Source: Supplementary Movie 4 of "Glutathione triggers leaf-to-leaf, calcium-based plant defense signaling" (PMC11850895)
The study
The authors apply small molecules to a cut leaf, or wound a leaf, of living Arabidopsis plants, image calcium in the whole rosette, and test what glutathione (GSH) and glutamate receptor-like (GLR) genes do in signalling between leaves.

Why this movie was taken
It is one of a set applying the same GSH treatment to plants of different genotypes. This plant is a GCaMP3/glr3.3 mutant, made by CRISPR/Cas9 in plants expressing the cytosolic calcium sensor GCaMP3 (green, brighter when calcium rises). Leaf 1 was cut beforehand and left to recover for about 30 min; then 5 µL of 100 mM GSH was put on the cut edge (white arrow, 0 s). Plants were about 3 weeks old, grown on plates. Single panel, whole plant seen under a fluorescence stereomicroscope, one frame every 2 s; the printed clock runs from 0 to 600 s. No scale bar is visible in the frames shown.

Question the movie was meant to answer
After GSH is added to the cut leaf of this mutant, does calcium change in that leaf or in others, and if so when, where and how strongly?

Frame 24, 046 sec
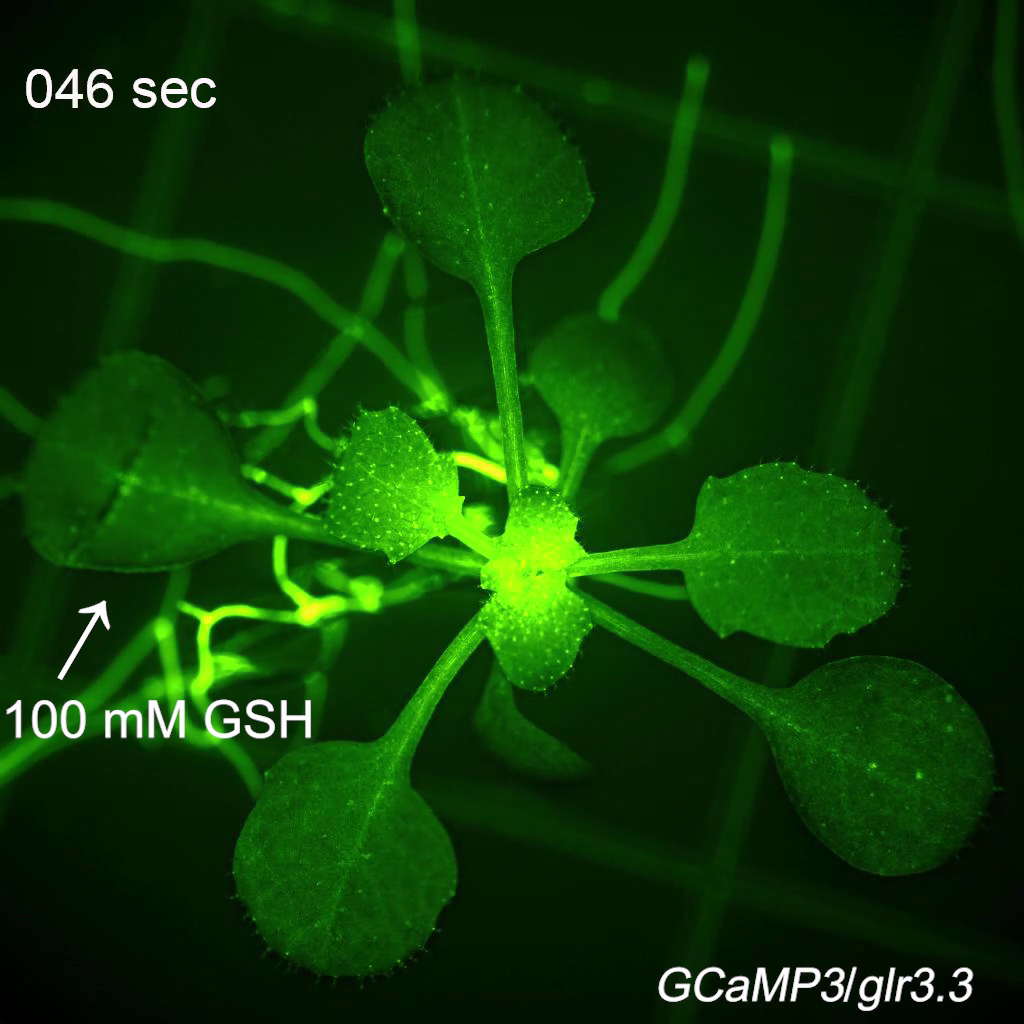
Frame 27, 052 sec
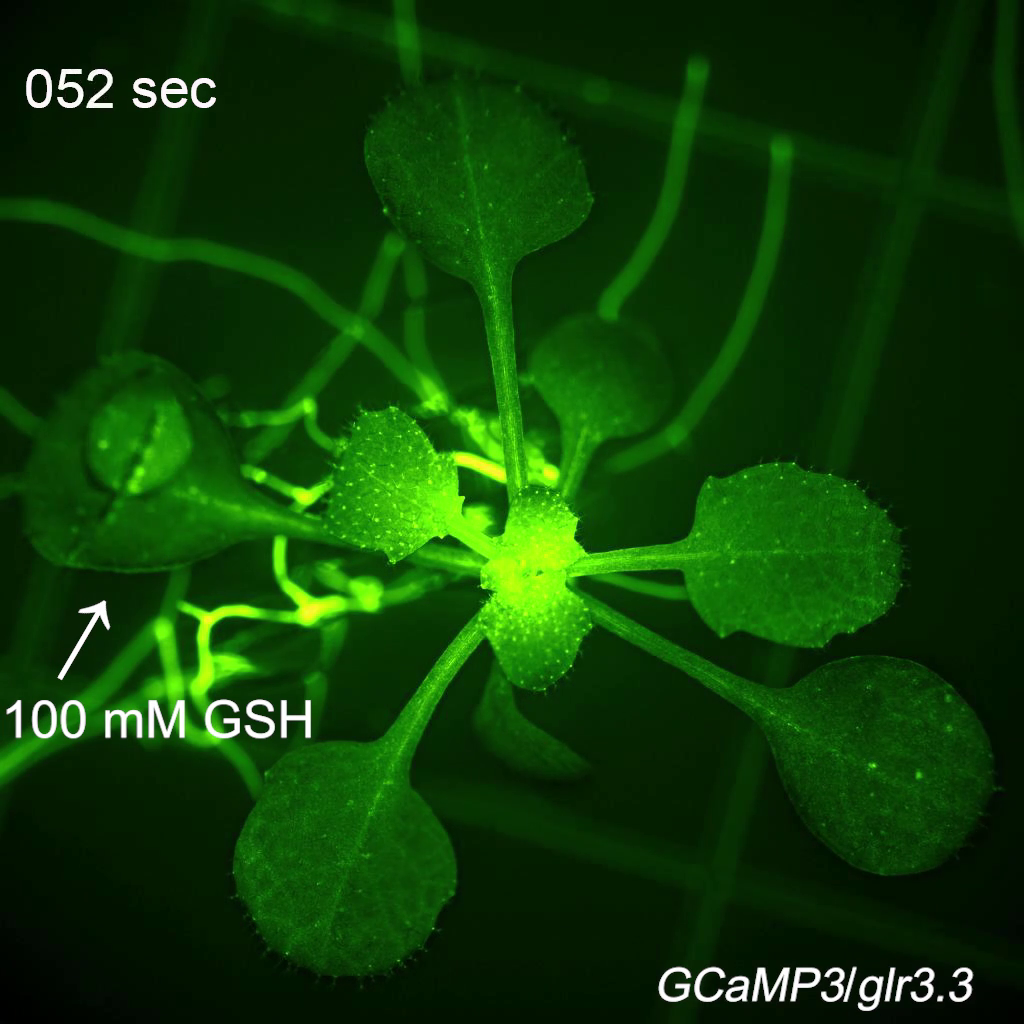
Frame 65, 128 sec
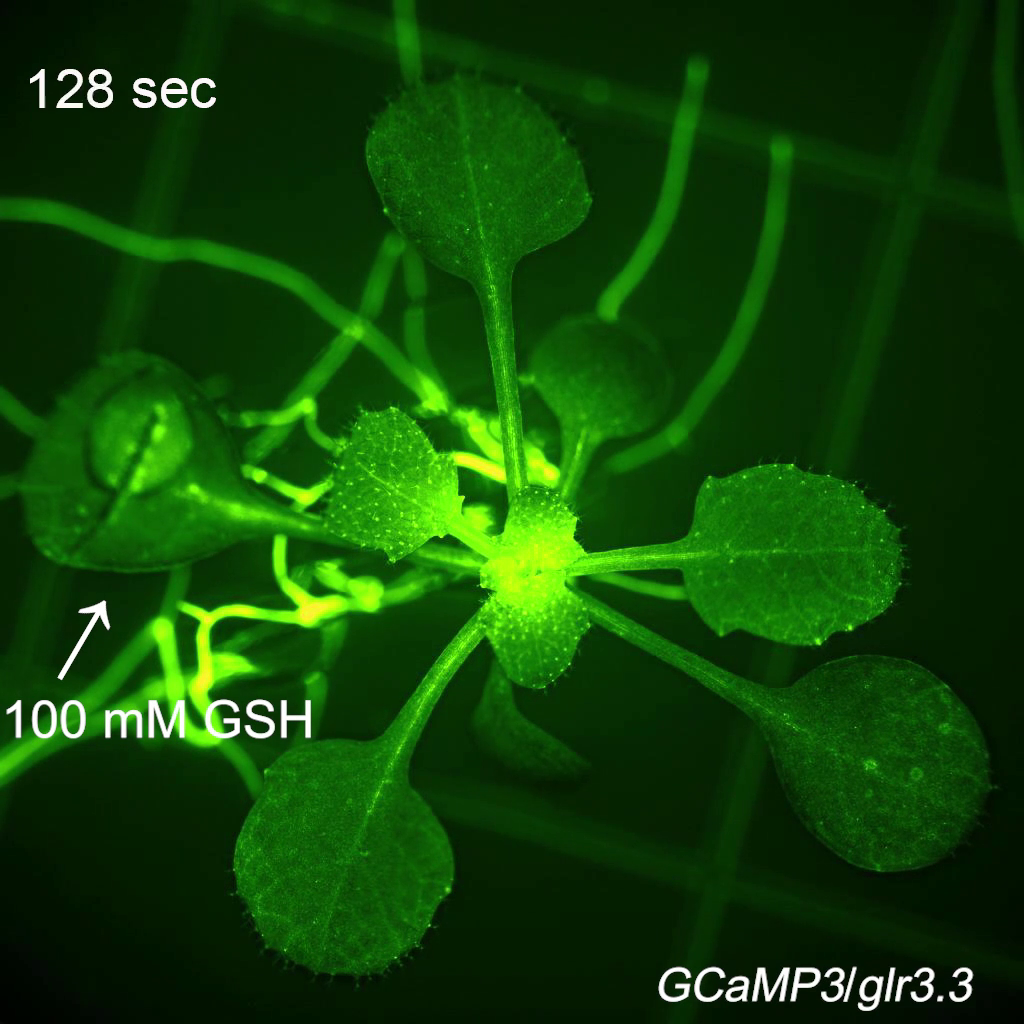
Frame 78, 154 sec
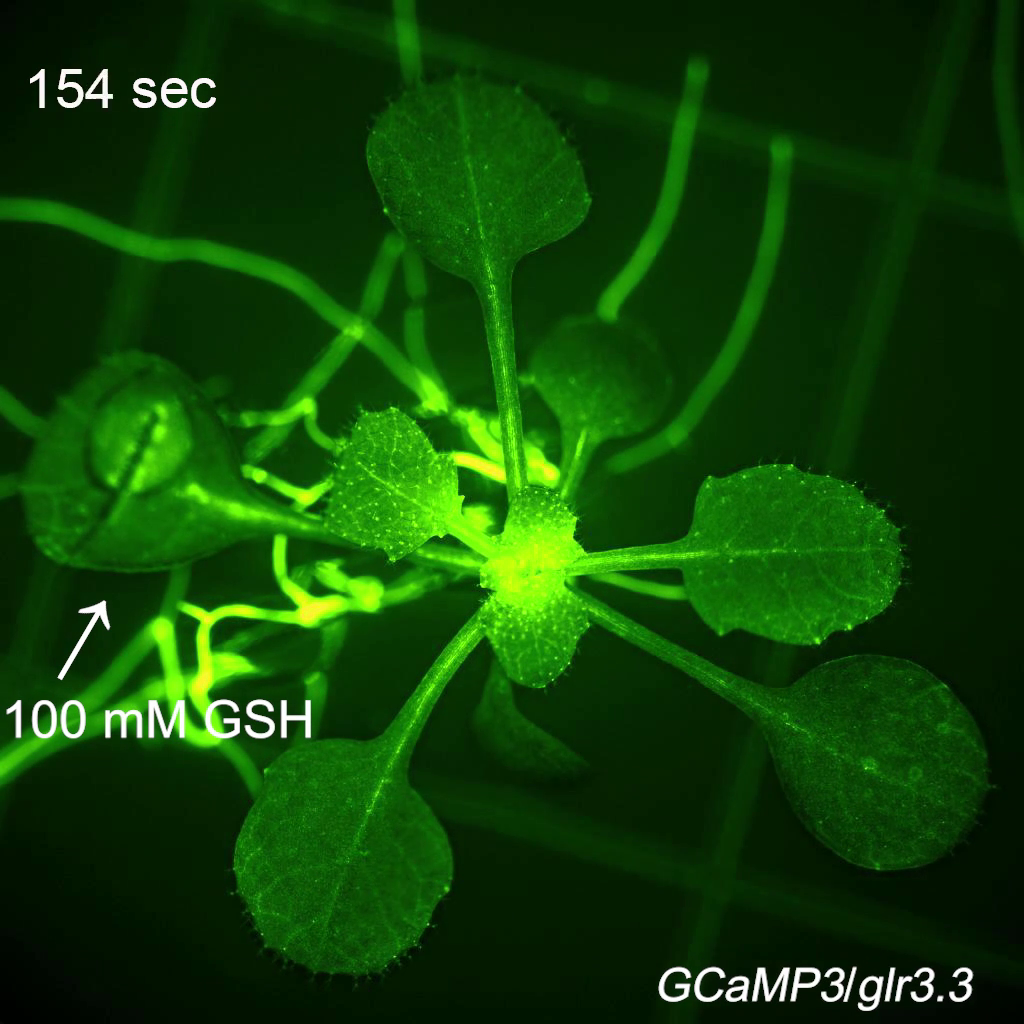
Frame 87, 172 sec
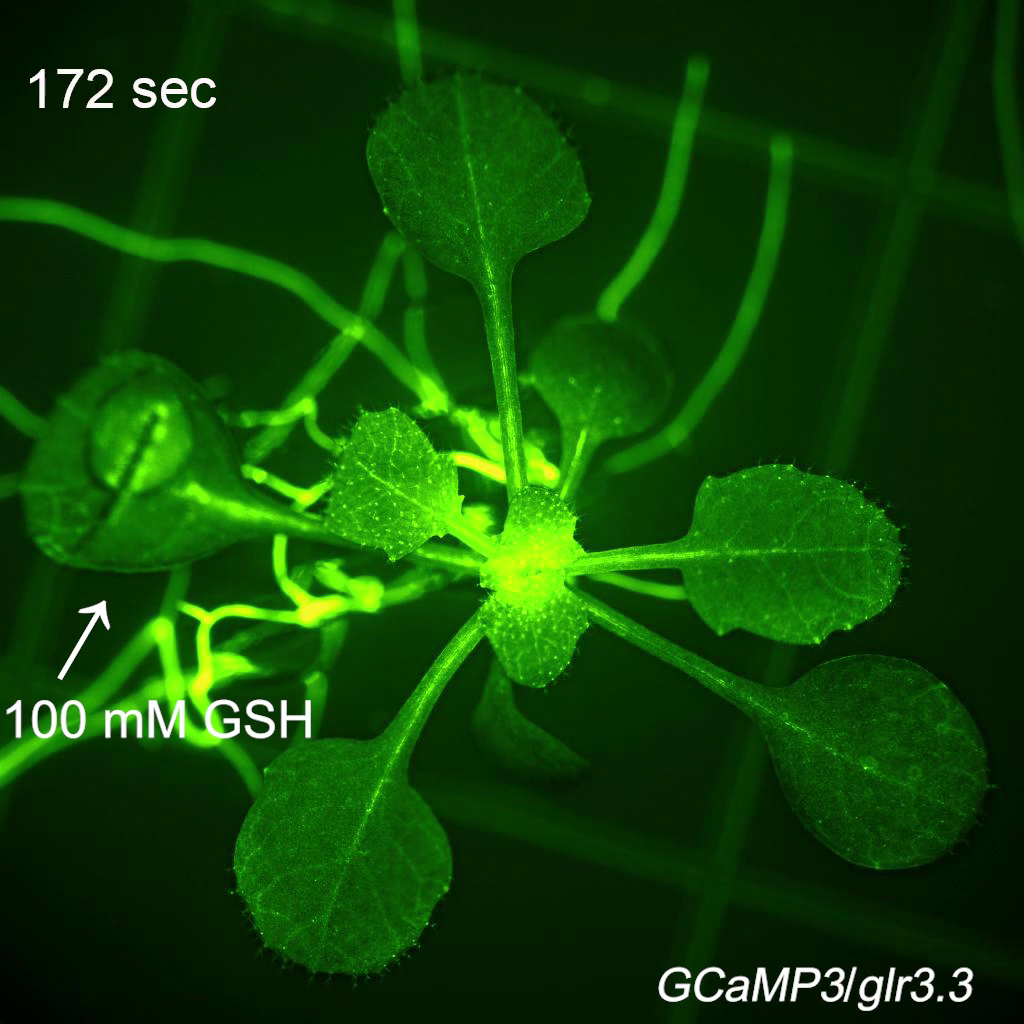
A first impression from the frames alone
Tissue that fired before or around the drop stays weak later, while the one expanded leaf that did not fire early responds most. Seen: net-like margin patches light up in the mature leaves at about 34-100 s. In the late phase those outer blades stay dim, and the gain sits in midveins and blade bases. The small toothed leaf shows no early patches and later forms the strongest network, densest at its tip and margins. Inference: the early, GSH-independent rise may leave margins refractory through channel desensitisation, activated pumps or an emptied ligand pool. Part of the weak distant response blamed on losing GLR3.3 could then be history in this one plant. Leaf age and closeness to leaf 1 are strong confounds.

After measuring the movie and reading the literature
Early-firing leaf edges stay dim: position or history?
In one mutant plant, the edges of three of four mature leaves that flashed with calcium around the time of treatment later gained little, but the flash and the leaf edge almost coincide, so the movie cannot show that the flash tired them out, and the leaf the paper measured did not flash.

The first reader noticed that in a glr3.3 mutant, leaf margins that lit up early stayed dim later, while a small leaf without early patches later lit up strongly, and suggested that early firing leaves tissue refractory. The tests that would decide this, a repeat glr3.3 plant, a quiet one, or a margin rise evoked on purpose, are not in the movie set.

The early event is real in four of four mature leaves of this one plant. Net-like patches at tips and edges start at frames 18-27 and peak at 82-102 s; in three leaves they begin before the drop is visible. The small toothed leaf has none. The whole field also dims and steps in brightness, so I normalised to agar and registered each leaf.

The late contrast holds in three of four leaves: fired tissue ends at -0.04 to -0.10 dF/F, unfired lamina at 0.16 to 0.25. In the top leaf both gain nearly 0.4, and that leaf as a whole (0.41) exceeds the small leaf (0.27, underestimated by saturation), so 'the unfired leaf responds most' is not established.

Is it history? Fired tissue is nearly all edge, unfired nearly all interior. With position removed, the association is negative in two leaves and positive in two. The strongest-firing leaf shows no mirror difference, and within fired zones the hardest-firing spots are not consistently the weakest later. Against my reading, fired tissue is lower in six of seven edge-matched bins and two of three mirror tests, in the right leaf firing predicts better than position, and the small unfired leaf does light up at its margins. A local effect is therefore possible but not shown.

Position together with leaf identity is the likelier explanation. In published glr3.3 stills after cutting or Glu, apparently of one plant, late signal fills midveins and bases while margins stay dim without visible earlier patches, although brief ones could be missed. In one wild-type leaf after wounding the base ends brighter than the tip. Neither of two other whole-plant GSH movies shows early net-like margin patches.

The larger worry, that history might mimic loss of GLR3.3, is not supported for the published measurement: the paper measures leaf 6 alone, as a whole leaf, and leaf 6 here is the small leaf that did not fire. The paper's stills jump from 0 to 300 s and so omit the early margin event.

Refractory calcium responses to repeated elicitors are known. The deciding experiment is to evoke a margin rise in one half of a leaf before GSH and compare the other half.

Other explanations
1. Local refractoriness after the early rise (about 20%). For: fired tissue of toothed, round and right leaves changes by 0.01, -0.03, -0.04 from 128-158 s to 358-378 s, against 0.14-0.17 for unfired lamina; 6 of 7 edge-matched bins; mirror differences -0.13 and -0.20 in 2 of 3 leaves; the unfired small leaf lights at its margins. Against: mixed partial correlations, no consistent fine-scale anticorrelation, equal late gain in the top leaf (though its fired tissue also rises slightly less, 0.18 vs 0.23). Desensitised channels, activated pumps and emptied ligand pools are all untested.

2. Measurement history as the main cause (about 15%). For: the early rise has not fully decayed at 128-158 s, which shrinks the apparent later rise; fired zones start with a slightly larger fall from frame 1 (1.11-1.14 vs 1.09-1.11); leaf movement and tilt and brightness steps. Against: the end-point contrast in three leaves survives agar normalisation.

3. Leaf age and vascular connection for the small leaf. For: it is leaf 6, the paper's target leaf for leaf 1. One plant cannot separate age, connection and closeness; this is part of the best explanation, not excluded by any test.

The larger claim, that history in this plant feeds the weak distant response blamed on losing GLR3.3, is not supported for the plotted result: the ROI is the whole of leaf 6, which did not fire here (1 of 1 plant seen), and the n = 5 glr3.3 mean is about 0.2 at 500 s against a wild-type peak near 1.0, read from the plot. Whether leaf 6 was also quiet in the other glr3.3 plants is unknown.

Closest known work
Nearest opened paper: PMC13164986 (2026 review, passages read): calcium responses in plant cells are strongly suppressed when an identical elicitor follows soon after the first. Same: earlier calcium response, weaker later one. Different: identical applied elicitors, not an unexplained margin rise followed by GSH. Left as new: only the unproven association in 3 of 4 leaves of one plant.
PMC11850895 (source; opened): same plant and late weak response; early patches and any link not described in what I read.
PMC12411437 (passages read): GLR3.3/3.6 act in the vasculature and other channels are needed beyond it; bears on the midvein layout, not on refractoriness.
PMC10511701 and PMC8904797 (abstracts only, not opened): touch at leaf tip or trichomes evokes calcium waves; possible kin of the early patches, untested.

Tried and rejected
Translation-only registration failed for the round leaf, replaced by affine contour registration. A first tile analysis crashed. Un-normalised traces suggested fired tissue ending well below baseline; part of that was field-wide dimming. Onset-versus-late maps in Movies 6 and 7 were not used as tests: masks took in neighbouring tissue and Movie 6 was near saturation. For the record they gave onset-late rho 0.17 and -0.24, edge-distance-late rho 0.72 and -0.08, basal vs tip 145/146 and 106/91. The Movie 2 map is affected by early movement. Two glr3.3 stills first counted as separate plants look like one plant. Searches for leaf calcium refractoriness and spontaneous margin waves found no matching case.

